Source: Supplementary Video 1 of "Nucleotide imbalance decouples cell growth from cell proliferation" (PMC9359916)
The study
The authors add single nucleobases or nucleosides, such as guanine, to cultured mammalian cells to change the relative levels of intracellular nucleotides, and test what this does to cell growth, the cell cycle and stress signalling.

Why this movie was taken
It is the untreated control for live imaging of guanine-treated cells. Human A549 cells stably express mVenus-Gem1, a fluorescent protein fused to truncated geminin, whose degradation depends on the cell cycle. Nuclei are fluorescent (green) between the G1/S transition and mitosis, and not in G1. The green is overlaid on a grey transmitted-light view of the cells. Single panel, standard medium with no added guanine. IncuCyte system, 10× objective, one image every 45 min. The printed clock runs from 2d 3h 0m to 5d 3h 0m; how its zero relates to plating is not stated. No scale bar.

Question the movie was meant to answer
How do the reporter signal, the shape and the number of untreated cells change over time, and what happens to individual cells and their daughters?

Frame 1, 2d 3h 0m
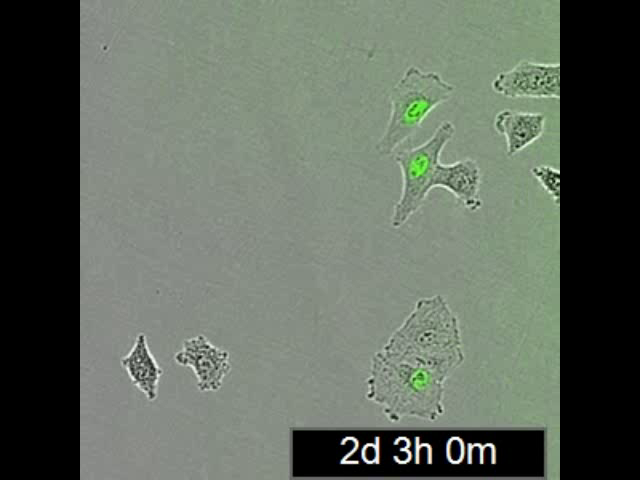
These are human A549 lung carcinoma cells, growing sparsely with room to spread, and mVenus-Gem1 reports where each one is in its cycle. The geminin fragment is made throughout, but in G1 the ubiquitin ligase APC/C-Cdh1 marks it for destruction. Other work shows that APC/C-Cdh1 is switched off around the G1/S transition, so the reporter builds up in the nucleus through S and G2 until the APC/C reactivates in mitosis and clears it. DNA replication needs balanced purine and pyrimidine nucleotides. The study disturbs that balance with guanine, which cells salvage into GMP, whereas these untreated cells give the normal rhythm of growth and division for comparison.

The population is unsynchronised. Of about ten cells in view, including those cut by the edge, three hold nuclear reporter and so are in S or G2: two elongated neighbours, and the lowest cell of a broad, flat group of probably three. Its dimmer signal does not by itself date its S-phase entry, since expression level varies between cells. The rest lack reporter, as expected in G1, though a single frame cannot exclude quiescence or weak expression. Several of these are compact and granular, including two lying close together far from the others. All are attached, with ruffled or tapering edges, and none is rounded for mitosis.

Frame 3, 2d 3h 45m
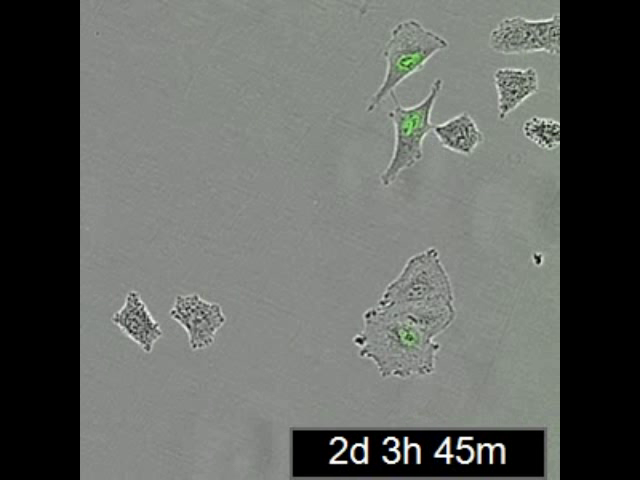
The cells are crawling and remodelling their contacts, and none divides. The reporter-negative cell that was broadly joined to the lower elongated cell has drawn away, its body becoming compact and angular and only a thin strand still linking the two. Actomyosin contraction probably pulled in its rear while adhesions in the contact zone let go. A fine thread now also spans the two elongated cells, probably a retraction fibre or membrane tether. By contrast, the broad group stays joined while small ruffles reshape its free margin, and the triangular cell near the edge has lost the lobe on its side.

The same three cells keep nuclear mVenus-Gem1, so they remain in S or G2. All three nuclei look dimmer, but the background faded with them, so this is probably a change in imaging or display rather than geminin destruction. They also stay flat, without the rounding expected at mitosis, and no new nucleus has switched on.

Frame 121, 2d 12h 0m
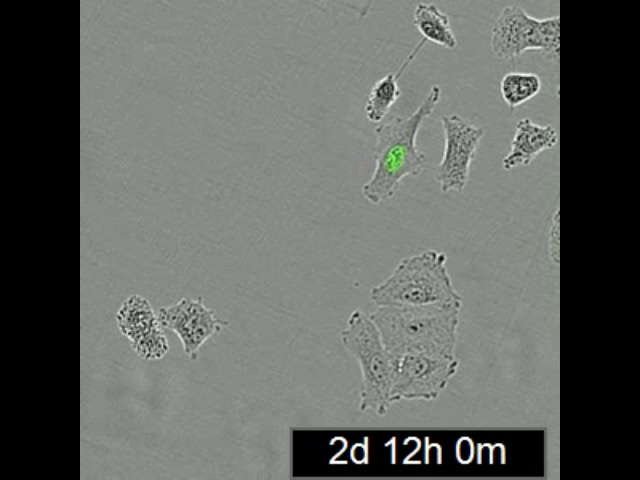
Three cells have divided, and the two labelled mothers show how mitosis clears mVenus-Gem1. At 2d 7h 30m the reporter in the broad, flat cell has spread through its still-flat cytoplasm, as expected once the nuclear envelope breaks down. By 8h 15m two reporter-free daughters lie side by side, probably because reactivated APC/C had the geminin fragment degraded, and by 9h 0m they have flattened again. The upper elongated cell follows: at 10h 30m it is rounded, still labelled, with a metaphase-like bar across it. By 11h 15m it is two reporter-negative daughters, which have crawled further apart by 12h 0m on a thin strand, probably an unsevered cytokinetic bridge. The lower elongated cell remains in S or G2.

A distant cell with no visible reporter also split by 7h 30m, so some unlabelled cells are cycling with weak or silenced expression rather than sitting in G1. The rounded, reporter-negative cell near the edge may be entering mitosis too.

The other two broad cells stay flat and unlabelled in contact with the dividing one, so division does not spread through the group.

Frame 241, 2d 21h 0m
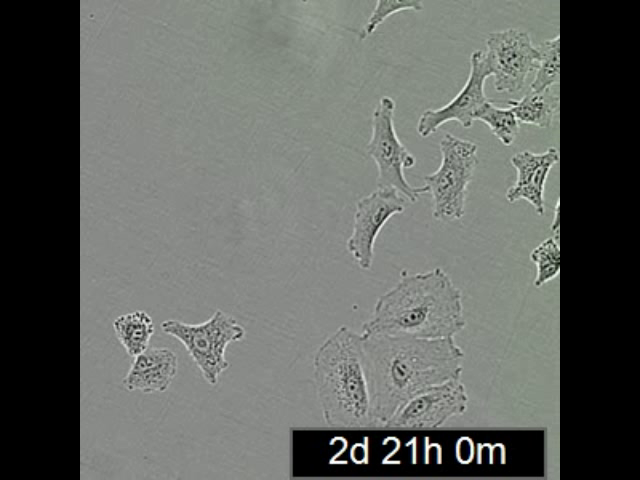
Two more labelled cells have completed mitosis, and the reporter has gone from every nucleus in view. The lower elongated cell was still flat and labelled at 2d 12h 0m; at 12h 45m it is contracted, with reporter filling it around bar-like chromosomes, and by 13h 30m it is two compact, reporter-free cells joined by a thin strand. Its geminin fragment was therefore probably degraded within those last 45 minutes. An edge cell repeats the sequence: its reporter is nuclear at 17h 15m, fills the rounded cell around a metaphase-like bar at 18h 0m, and is almost absent from two round daughters at 18h 45m, which are pulled apart on a long tether by 19h 30m.

The rounded, reporter-negative edge cell also split by 12h 45m, supporting the earlier suspicion that unlabelled cells cycle too, so the dark field is not proof that all are in G1.

Daughters re-adhere and spread within hours, some touching neighbours and others migrating toward the edge group. The broad cells have flattened further, and the daughters among them remain unlabelled almost 13 hours after division, consistent with growth in G1.

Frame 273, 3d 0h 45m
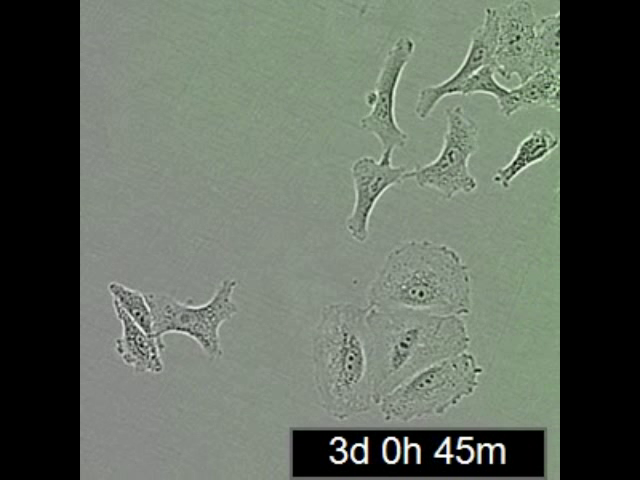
The cells are between divisions, spending these hours on migration and contact rather than mitosis. None rounds up and no nucleus regains mVenus-Gem1; the brightening toward one side spans bare dish as well as cells, so it is uneven background, though it could hide a faint nuclear signal. The labelled broad cell's daughters have now been reporter-free for about 16.5 hours, which fits a long G1, with weak expression as an alternative.

The star-shaped cell reached the compact pair by 3d 0h 0m, enclosing a small gap that closed as the pair elongated and pressed together. This probably reflects actin-driven protrusion followed by adhesion, perhaps through cadherins. Two daughters of the elongated cells likewise joined end to end within 45 minutes, but their contact later narrowed to a neck, so such links remain under tension. The broad cells ruffle at free margins and keep their shared borders, while granules gather beside the nucleus in the uppermost, probably through microtubule transport.

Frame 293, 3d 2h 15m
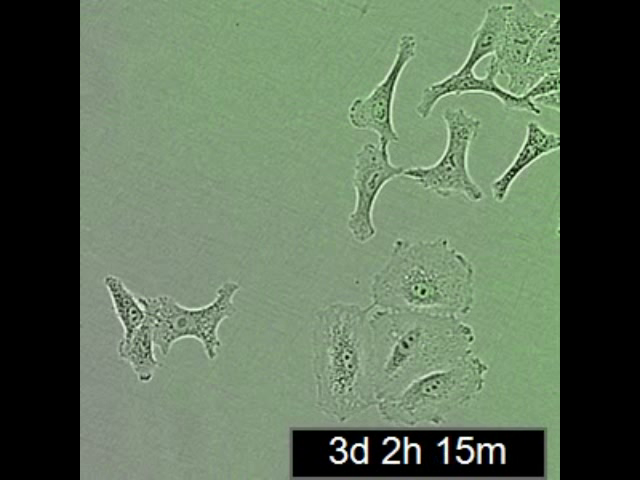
The uppermost broad cell is probably passing from G1 into S phase, the first sign of mVenus-Gem1 returning since the wave of divisions. Its nucleus is faintly labelled by 3d 1h 30m and clearer by 2h 15m. The background also brightens, but this nucleus outshines its own cytoplasm and the neighbouring broad cells' nuclei, so new reporter is the better explanation. As APC/C-Cdh1 loses activity, newly made geminin fragment would escape destruction and accumulate. The upper elongated cell shows a weaker nuclear rise by 2h 15m, so its entry is tentative. The other broad cells remain unlabelled, so these neighbours are not in step.

No cell divides. The upper elongated cell spreads a broad lobe beside its nucleus while its far arm thins, yet keeps its narrow link to the cell below. The granular cell near the edge stretches from a compact form into a spread, tapered one, probably by actin-driven protrusion and new adhesions. The compact pair shortens its shared border but stays attached to the star-shaped cell.

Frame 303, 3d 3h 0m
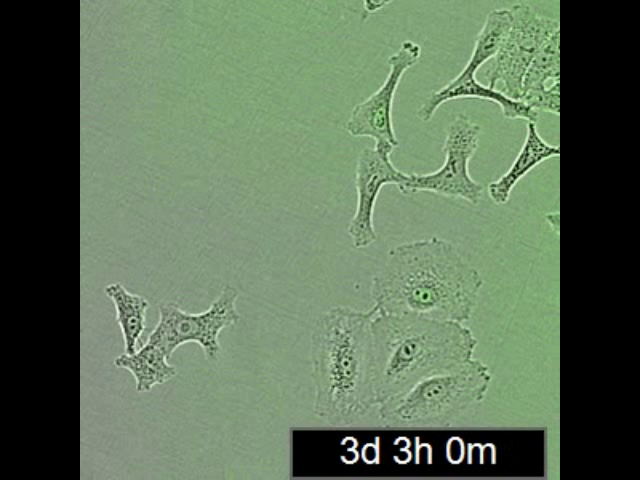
The upper elongated cell now looks committed to S phase, which firms up the tentative call at 3d 2h 15m. Its nucleus stands out clearly from its own cytoplasm, while the cell it touches below stays unlabelled, so uneven background cannot explain the rise. The uppermost broad cell keeps its nuclear mVenus-Gem1, probably slightly brighter, as expected if APC/C-Cdh1 stays off and the geminin fragment keeps accumulating. Its broad neighbours show no clear nuclear reporter, so contact does not bring cells into S phase together. No cell divides.

The cells keep exchanging contacts. The star-shaped cell loses its border with the upper cell of the compact pair, opening a cleft, while broadening its contact with the lower one; the pair now meets only near one tip. The granular edge cell extends to touch the branched cell, and the gap beside that cell largely closes, probably through lamellipodial spreading of its flat neighbour.

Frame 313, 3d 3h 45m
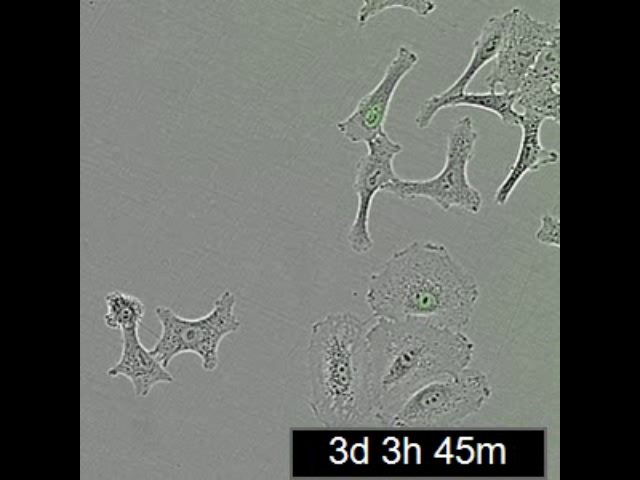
The two cells that recently gained mVenus-Gem1, the upper elongated cell and the uppermost broad cell, are still in S phase or beyond, with APC/C-Cdh1 presumably off. Both nuclei stay labelled even though the background signal has dropped sharply, so their reporter is not an artefact of the earlier haze. Their slightly lower brightness fell with that background and does not show geminin loss. The other broad cells remain clearly unlabelled, which fits continued G1 or weak expression.

The larger change is in the compact pair. Its upper cell has gathered into a granular mound with a ragged, ruffled or blebbing edge, linked to its partner by a narrow stalk. Actomyosin contraction with loss of adhesion probably drove this. Mitotic entry or early death is possible, but neither is established. The star-shaped cell has also pulled back, reducing its broad contact with the lower cell to a tip, so the contact gained at 3d 3h 0m was short-lived. No cell divides.

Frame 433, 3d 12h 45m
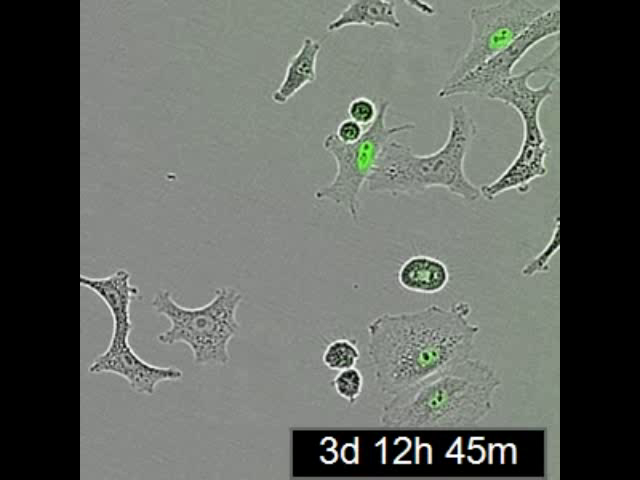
The population has reached its second wave of division, with cells entering S phase and mitosis at different times. The lower elongated cell gains nuclear mVenus-Gem1 by 3d 5h 15m, and the left broad cell and one cell of the upper edge group by 6h 0m, while the other two broad cells are labelled by 10h 30m. All four broad neighbours have now switched on, so their dark period of 22 hours or more was a prolonged G1 or a quiescence they left, rather than weak expression.

A brightly labelled cell at the upper edge splits between 7h 30m and 8h 15m, and its daughters respread by 9h 45m. By 12h 45m the upper elongated and left broad cells have each become two compact cells with little or no reporter, consistent with APC/C-driven destruction. The uppermost broad cell has rounded, its reporter no longer confined to a nucleus, probably in metaphase or early anaphase. It first lit up about 11 hours earlier, a rough measure of S plus G2.

The contracted cell of the compact pair lost its mound shape by 5h 15m and stays attached and undivided through 12h 45m, so it was neither dying nor entering mitosis.

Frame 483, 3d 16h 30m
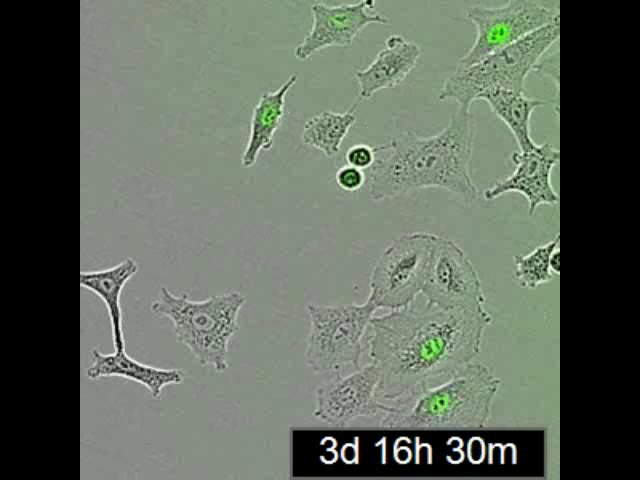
The second wave of division continues while other cells enter S phase. The uppermost broad cell, rounded at 3d 12h 45m, has become two flat, reporter-free daughters by 13h 30m, confirming it was in mitosis and showing how quickly cells can re-adhere. The lower elongated cell follows: its mVenus-Gem1 spreads through a still-elongated cytoplasm at 15h 45m, probably because the nuclear envelope has broken down before rounding. By 16h 30m it is two round cells without the bright reporter, consistent with APC/C-driven destruction. It lit up about 11 hours earlier, much like the uppermost broad cell.

The upper elongated and left broad cells' daughters have also respread, and the former pair has moved apart on a thin thread.

Meanwhile two sisters born from the upper-edge cell by 8h 15m enter S phase close together: the spindle-shaped cell shows nuclear reporter by 13h 30m, probably from 12h 45m, and its upper-edge neighbour by 15h 0m. Their G1 thus lasted only about five to seven hours, against 22 or more in the broad group. The two undivided broad cells stay labelled and brighten, still in S or G2.

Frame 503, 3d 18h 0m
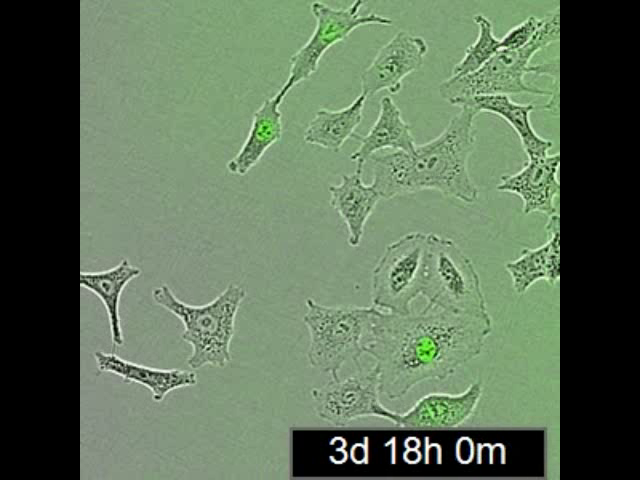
The second wave of division goes on, and the lowest broad cell is now entering mitosis. By 3d 18h 0m its mVenus-Gem1 fills a body drawn into a lens on a thin strand, so its nuclear envelope has probably broken down while its adhesions release. The middle broad cell still confines its reporter to a now rounder nucleus, so it remains in S or G2.

A labelled cell in the upper edge group completes mitosis. Flat at 16h 30m, it is rounded at 17h 15m, with reporter surrounding a metaphase-like bar, and by 18h 0m it is two reporter-free daughters. APC/C probably cleared the geminin fragment within that last 45 minutes.

The lower elongated cell's daughters spread quickly: spindle-shaped on a strand by 17h 15m, they are broader and further apart by 18h 0m, as expected when adhesions rebuild in early G1. The spindle-shaped cell and its upper-edge neighbour stay labelled and now touch end to end, while the link between the two distant cells thins to a thread by 17h 15m and has parted by 18h 0m.

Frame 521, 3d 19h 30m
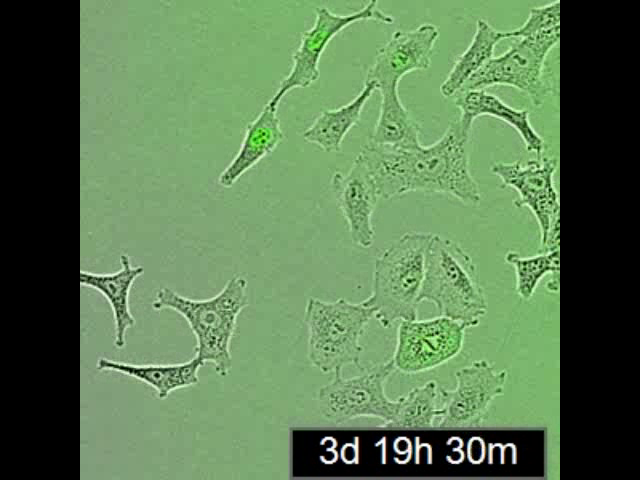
The last two undivided broad cells pass through mitosis one after the other. The lowest, entering mitosis at 3d 18h 0m, is two daughters without the bright reporter by 18h 45m, consistent with APC/C-driven destruction of the geminin fragment. By 19h 30m they have flattened and moved apart, still joined by a short dark strand, probably the midbody bridge awaiting abscission.

The middle broad cell keeps mVenus-Gem1 in its nucleus at 18h 45m, yet by 19h 30m the reporter fills a contracted body around a metaphase-like bar. Nuclear envelope breakdown, adhesion release and chromosome alignment therefore fit within about 45 minutes. Its withdrawal opens gaps to its neighbours, but it keeps contact with the two cells above, so it has not fully detached.

In the upper central group, the topmost cell gains nuclear reporter, faint at 18h 45m and clearer by 19h 30m while adjoining nuclei stay unlabelled, so it has probably entered S phase. It was born by 12h 45m, so its G1 lasted about six hours. One daughter of the uppermost broad cell also shows a faint nuclear rise from 18h 45m, tentative against the growing haze. The linked spindle-shaped pair remains in S or G2.

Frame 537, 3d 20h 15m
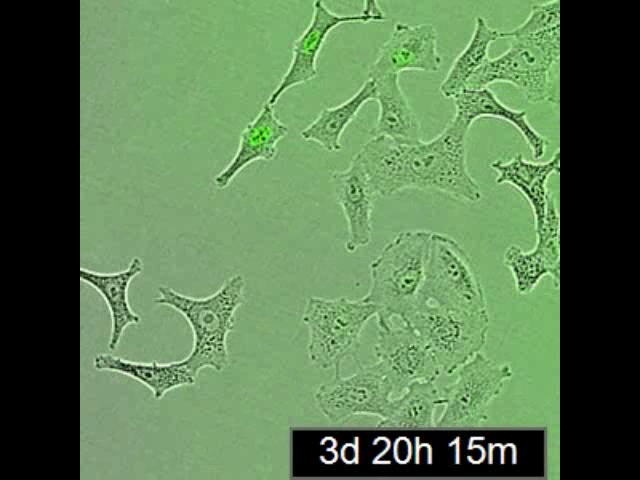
The middle broad cell has finished mitosis, so all four broad neighbours that lit up in this cycle have now divided. Between images it went from metaphase with mVenus-Gem1 throughout its cytoplasm to two flat daughters without the bright reporter, so anaphase, cytokinesis and probably APC/C-driven geminin destruction fit within about 45 minutes. Granules ring each daughter's central region, probably around reforming nuclei. The daughters have already spread into the gaps opened by their mother's contraction, shrinking the space below the upper two cells to a small hole. Actin-driven protrusion probably drove this, and contacts and adhesions kept through mitosis may have made it faster.

The lowest broad cell's daughters keep their dark bridge about 90 minutes after they were first seen divided, so abscission is probably still incomplete. The linked spindle-shaped pair remains in S or G2. The topmost cell of the central group also stays labelled, supporting its S-phase entry.

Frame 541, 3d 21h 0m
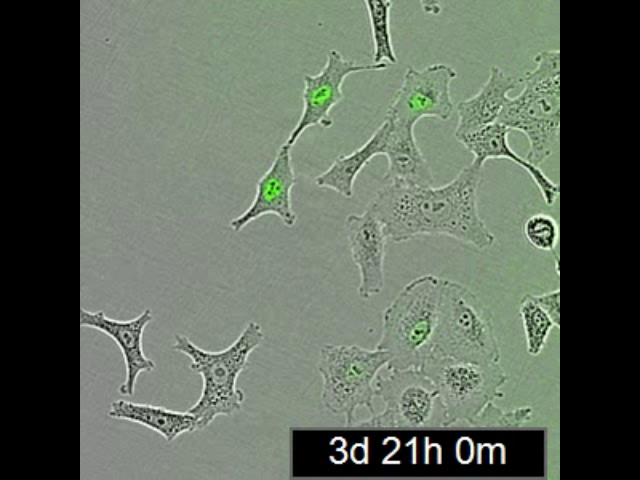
Two cells of the broad group are probably entering S phase while their neighbours remain in G1 or have just divided. In the upper left cell, nuclear mVenus-Gem1 that was faint from about 3d 18h 45m is now distinct even though the background has dimmed, as expected if APC/C-Cdh1 has switched off. The cell to its left shows a weaker rise, so its entry is tentative. The upper left cell is a daughter from the division seen by 13h 30m, so it spent only about five to seven hours unlabelled, far less than its mother's generation. Its sister beside it stays dark.

A branched, reporter-negative edge cell has rounded around a metaphase-like bar, keeping a thin retraction fibre. It is probably in mitosis, again showing that some unlabelled cells cycle.

The middle broad cell's daughters have closed the hole above them, and granules crowd around their nuclei. A short dark rod at their border is probably the midbody. The spindle-shaped pair and the topmost central cell stay labelled.

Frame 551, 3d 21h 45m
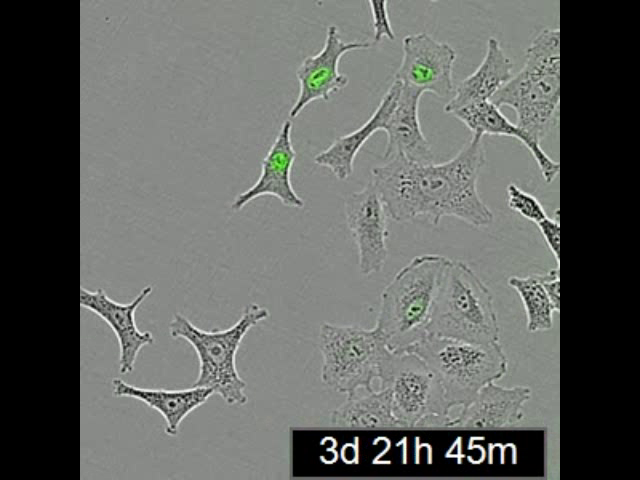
The branched edge cell has finished mitosis, confirming the metaphase call at 3d 21h 0m. Within 45 minutes its rounded body has become two compact, elongated daughters joined at a narrow neck, so anaphase, furrowing and the start of re-adhesion fit in that time. Neither mother nor daughters show mVenus-Gem1, so this division passed unseen by the reporter.

The middle broad cell's daughters keep spreading. The right one has replaced its spiky retraction points with a smoother, ruffled free edge, probably a lamellipodium, while its granules stretch out alongside its upper border. The dark rod between the sisters is now a compact dot, possibly a midbody remnant after abscission, though severing itself cannot be resolved.

The upper left broad cell keeps distinct nuclear reporter although background and signal both dropped, supporting S-phase entry. Its left neighbour remains only faintly labelled, so its entry stays tentative, and the possible sister is still dark. The spindle-shaped pair and topmost central cell remain in S or G2.

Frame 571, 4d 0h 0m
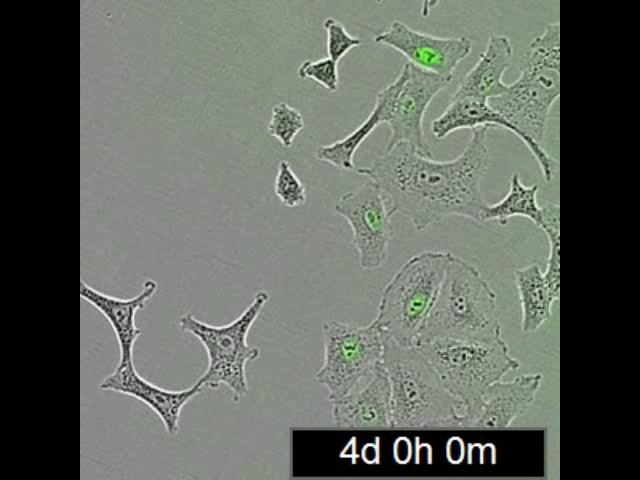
Both cells of the linked spindle-shaped pair have divided, one shortly after the other, while cells in the neighbouring groups move into S phase. The lower one goes from flat with nuclear mVenus-Gem1 to two round, reporter-free daughters by 3d 22h 30m; by 4d 0h 0m these have respread as small, separate cells. The upper one is still labelled at 22h 30m, but at the next image, 90 minutes later, is two compact, unlabelled daughters meeting at a point. The lower was visibly labelled for about nine hours and the upper for 7.5 to 9, against about 11 in earlier cells, so S plus G2 probably varies, though detection thresholds add uncertainty.

The left broad cell's nucleus is now distinct, firming up its tentative S-phase entry. The elongated cell below the central group also switches on, faint at 22h 30m and clear by 4d 0h 0m, some six hours after its birth. Weaker nuclear rises in a central cell, its upper-right neighbour and the lower left broad cell remain tentative against the brighter background.

The visible daughter of the branched edge cell contracts onto a thin thread, then spreads new arms, probably re-establishing adhesions.

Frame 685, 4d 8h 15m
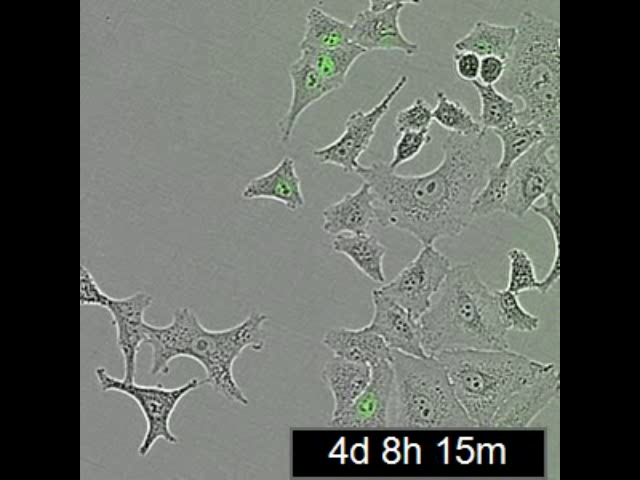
The second division wave runs on into a third round of S-phase entry. Six labelled cells divide: the topmost central cell by 4d 2h 15m, the left broad cell by 5h 15m, the upper left broad cell by 6h 45m, the elongated cell below the central group by 7h 30m, and the tentatively labelled central cell and its upper-right neighbour by 8h 15m. The elongated one shows the intermediate step: mVenus-Gem1 fills its contracted body at 6h 45m, and 45 minutes later two daughters without it replace it. The two broad cells were visibly labelled for roughly 8 to 10 hours, the topmost for about seven. Unlabelled cells also split, one central by 3h 45m and one near the edge by 7h 30m.

One of the distant branched cells divides too: by 3h 0m it is two dark, rounded daughters, then joined by a thin strand. It was born by 2d 7h 30m, so its cycle took about 43 hours, far longer than its labelled neighbours'.

All four daughters of the spindle-shaped pair now hold nuclear reporter, three of them joined in a chain, so they probably reached S phase about seven to eight hours after birth. A cell beside the chain, a daughter of the topmost central cell, lights faintly by 8h 15m. The lower left broad cell's reporter is now distinct. The other two distant branched cells only migrate and exchange contacts.

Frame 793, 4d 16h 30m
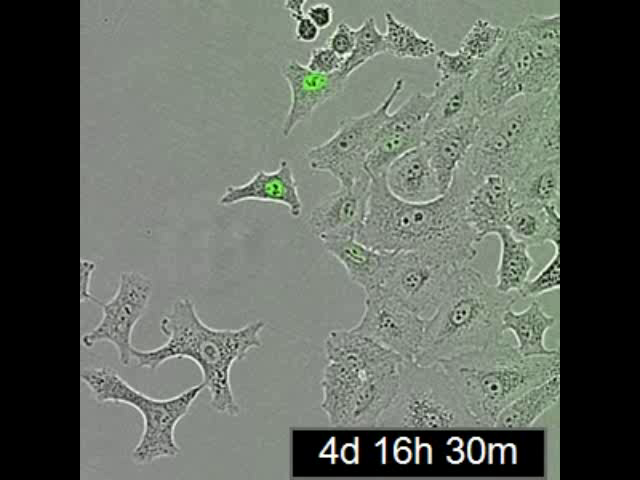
The upper group reaches mitosis as neighbouring cells close up into a nearly continuous sheet. The labelled cell beside the three-cell chain rounds at 4d 14h 15m and leaves two reporter-free daughters by 15h 0m. At 15h 45m the chain's upper two cells and the labelled cell to their right are all rounded, with reporter around metaphase-like bars; by 16h 30m each has become compact or still-round, unlabelled daughters. The chain's lowest cell and the isolated cell remain brightly labelled, so S plus G2 differs even among close relatives. The lower left broad cell became two compact, reporter-free bodies by 9h 0m, and its daughters soon flattened among their neighbours. Unlabelled cells also divide near the upper right.

By 16h 30m, two neighbours at the sheet's free margin and one central cell show faint nuclear mVenus-Gem1, probably early S phase.

The compact central daughters have spread; one presses a curved, probably lamellipodial edge against the large flat cell, whose upper margin has retreated. The distant branched cells neither light up nor divide in these hours.

